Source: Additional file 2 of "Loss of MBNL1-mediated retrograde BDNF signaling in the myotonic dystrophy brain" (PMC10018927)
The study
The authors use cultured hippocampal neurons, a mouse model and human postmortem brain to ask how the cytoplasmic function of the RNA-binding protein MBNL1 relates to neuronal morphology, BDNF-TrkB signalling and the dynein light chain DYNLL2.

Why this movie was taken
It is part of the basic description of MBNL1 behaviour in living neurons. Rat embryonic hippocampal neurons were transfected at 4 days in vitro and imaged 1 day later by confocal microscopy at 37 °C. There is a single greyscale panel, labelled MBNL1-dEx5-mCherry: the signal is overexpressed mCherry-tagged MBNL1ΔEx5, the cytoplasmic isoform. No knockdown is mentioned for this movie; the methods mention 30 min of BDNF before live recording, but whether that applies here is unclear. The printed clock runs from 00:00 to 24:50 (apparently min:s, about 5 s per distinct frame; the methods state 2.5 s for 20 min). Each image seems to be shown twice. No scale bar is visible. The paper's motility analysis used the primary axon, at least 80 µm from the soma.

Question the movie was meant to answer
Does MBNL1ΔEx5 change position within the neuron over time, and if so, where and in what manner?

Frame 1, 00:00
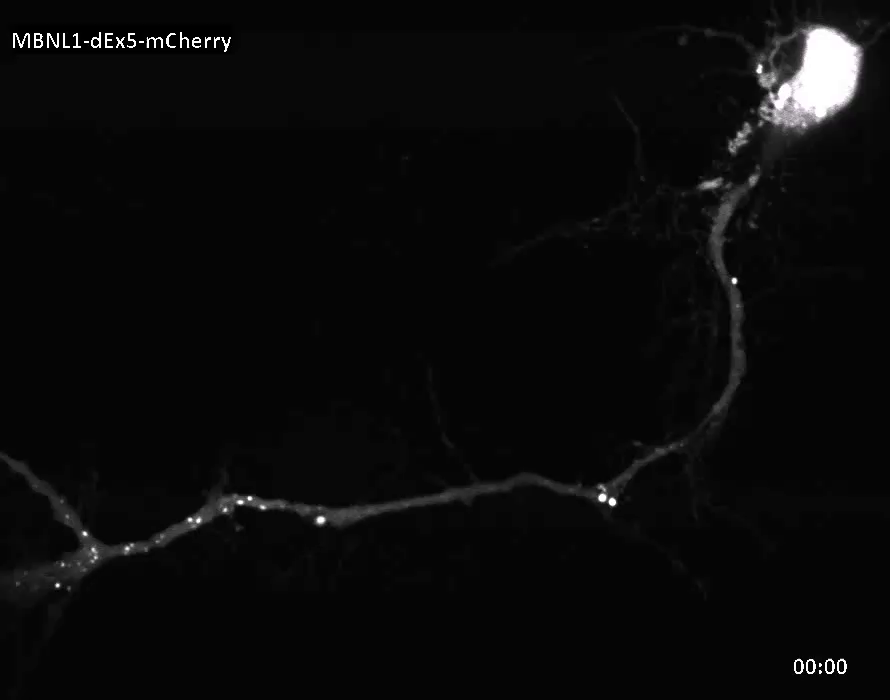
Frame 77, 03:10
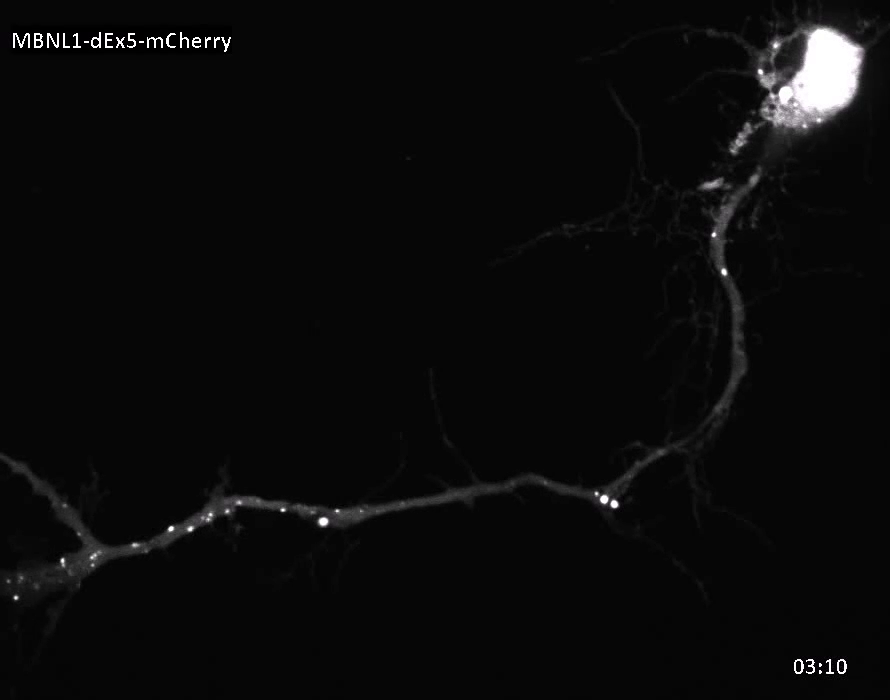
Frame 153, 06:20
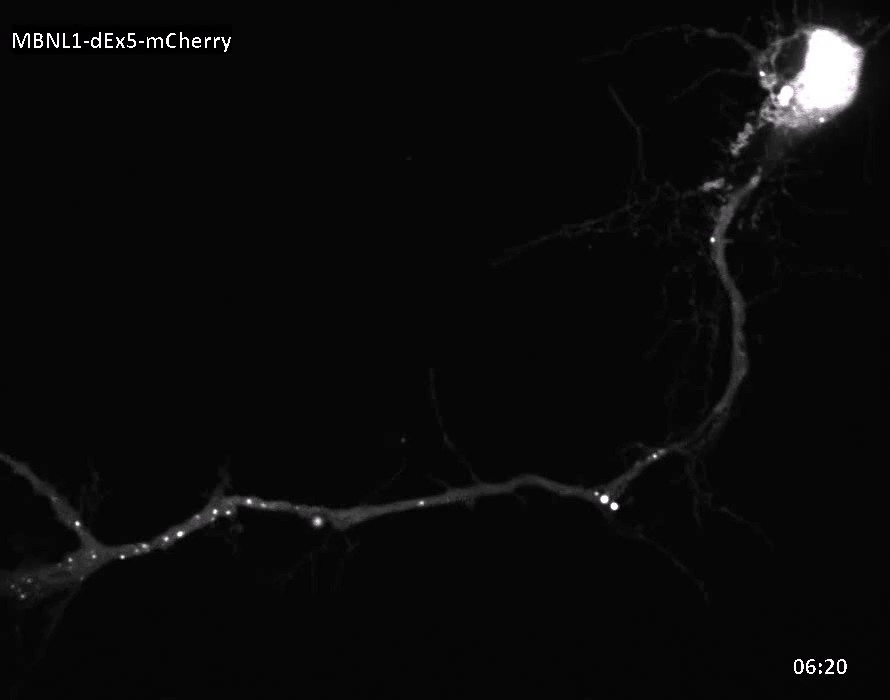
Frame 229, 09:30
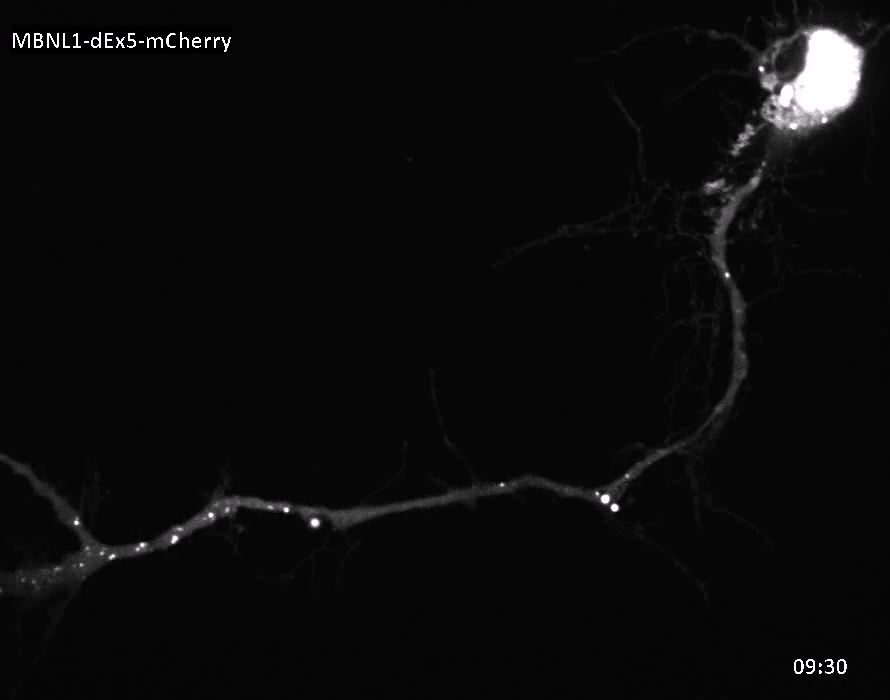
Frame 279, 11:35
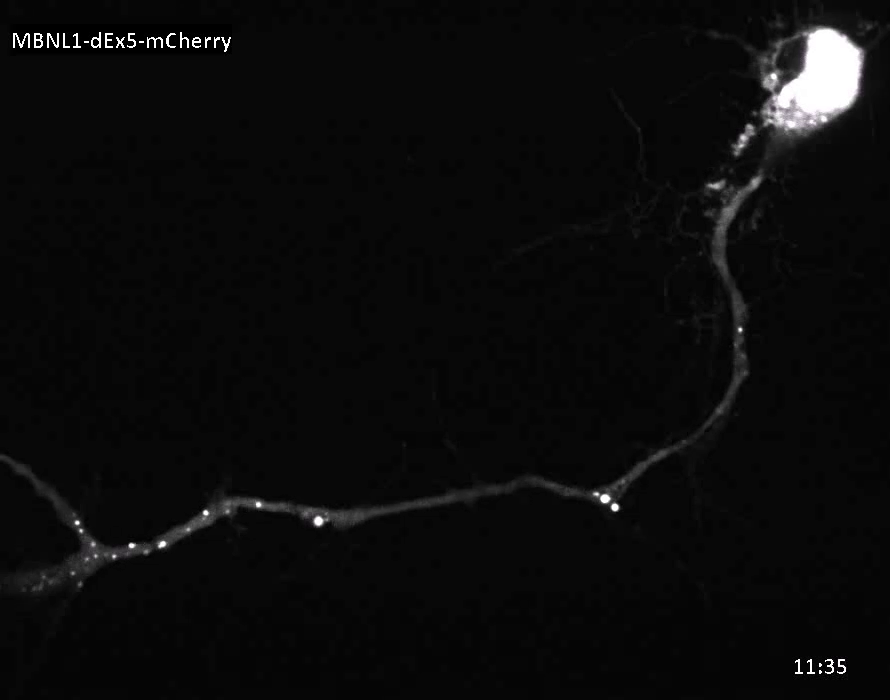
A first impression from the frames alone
Proximal MBNL1ΔEx5 puncta stop or turn at a few recurring places. Frames: the first proximal punctum sits at one spot from 00:00 to about 01:15. A punctum pauses close to that spot near 09:30, and the older proximal punctum parks at almost the same spot from about 16:10 to the end. A second level, nearer the soma, recurs as the newcomer's stop (02:10 to about 07:30), the somaward turning point near 15:40, and roughly the new granule's dwell from 19:20. A third, farther out, recurs as the 02:45 reversal and the pause near 11:00 to 11:35. Inference: stops may be set by fixed features of the shaft (microtubule ends, docked organelles, cortical anchors) and not only by random switching of motors on each granule. The match is by eye and there are few events, so chance is a real alternative.

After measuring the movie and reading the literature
Granule stops look recurrent but match chance
In one neuron, three bright MBNL1 granules near the cell body stop and turn many times, but once drift is corrected their stopping places coincide no more often than randomly shifted stops would.

The test that the claim needs came out against it. If stops were set by a few fixed places, stops of different puncta should coincide more often than chance. Among 32 stops and turns by three puncta in one neuron, 14 cross-puncta pairs lie within 5 px, against 13.9-17.8 expected under five nulls, with no excess at 3 or 8 px or with the final parking merged. A graded power test shows that three sites holding half of the stops would be found in 88-93% of cases, but sites holding a fifth in only about 20%. So dominant sites are unlikely, and a weak preference is not excluded. Tests in other MBNL1 neurons and with microtubule, actin or mitochondrial markers cannot be run: the only other movie shows another protein.

The pauses and turns themselves are real. A straightened kymograph shows granules that park for up to minutes and move over 100 px between stops. What weakens is the match of places. The first and last parkings do lie on the same shaft edge, near a faint filopodium base, within 2-3 px after drift correction. But the 09:30 pause is about 10 px away, and puncta crossed this place four times without stopping. At the second level, the early stop and the 15:45 turn match along the shaft but lie on opposite sides of it, and the 19:20 dwell misses. At the third, two turns and a pause agree within about 4 px, but the cited 11:00 pause is about 17 px off.

Some measurements lean the other way. Automatic detection gave p=0.001 against uniform placement at one threshold, though not against local jitter, and the first two sites held a stop in 4 of 8 and 4 of 6 visits against a mean of 0.34. A distal spot looked promising, but merging split stays left three visits and no densest-window excess (p=0.56-0.79; pair test p=0.056 against jitter).

The paper reports stationary and bidirectional MBNL1 and shows stop-and-go kymographs, without measuring where granules stop; Fig 2 and Additional files 1 and 4 add nothing on this. Revisited and shared pause sites are already established for synaptic precursors in cultured axons, so only the cargo would have been new.

Seen: stop-and-go movement and chance-level coincidence. Untested: the cause of any stop. The conclusion covers these three puncta only.

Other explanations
1. Fixed stop features (microtubule ends, actin patches, docked organelles). For: the A match. Against: no excess in the proximal shaft; no marker in the movie. A weak effect (about 20-30% of stops) would mostly be missed. About 15-20%.
2. A parked granule stops the next. For: P1 slowed 40 s at 92 beside P2 at 86 and came back to 93 at 4:45. Against: one pair only, and P1 got past. About 10% as a contributor; not testable here.
3. Drift or display artefact. Drift of about 5 px flatters the A match (under 1 px raw, 2-3 px corrected), but movements exceed 100 px. Under 3% as the whole account.
4. Filopodium bases as parking places: 1 site looked at (A), not tested.

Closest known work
PMC3103415 (opened), nearest: vesicles in cultured axons return repeatedly to the same pause sites and share them above simulated chance. Same claim and type of test; differs in cargo and in having hundreds of pauses. Left as new here: nothing demonstrated; only the cargo would be new.
PMC7873188 (opened): C. elegans vesicles pause at recurrent places taken as microtubule ends; about 73% pass through.
PMC6669925 (opened): lysosomes stall at dendritic F-actin patches, tested against shifted masks.
PMC10256740 (opened): MBNL1 without exon 5 forms motile bidirectional granules in neurons and anchored granules in myoblasts; no pause-site map in the passages read.
PMC10662051 (abstract in search only): opposing motors alone give runs, pauses and reversals.

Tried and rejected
The distal spot at arc about 742: five detections within 2-4 px and pair clustering p=0.009-0.015 against jitter, 0.09-0.11 against uniform. With split stays merged there are 3 separate stays; densest-window scan p=0.56-0.79, pairs p=0.056 (jitter) and 0.26 (uniform). Rejected as a finding.
Distal 430-695 clustering (jitter p=0.014-0.019, uniform p<0.001): has the same split-stay problem, not re-run merged, outside the claim.
First automatic P1 track locked onto P2; redone with waypoints.
Bead-pair drift not used for the shaft, since regions drift differently.
Raw sub-pixel match at A, p=0.012-0.028, was lost after local drift correction.
First positive control planted every event in clusters, too easy; replaced by the graded power test.

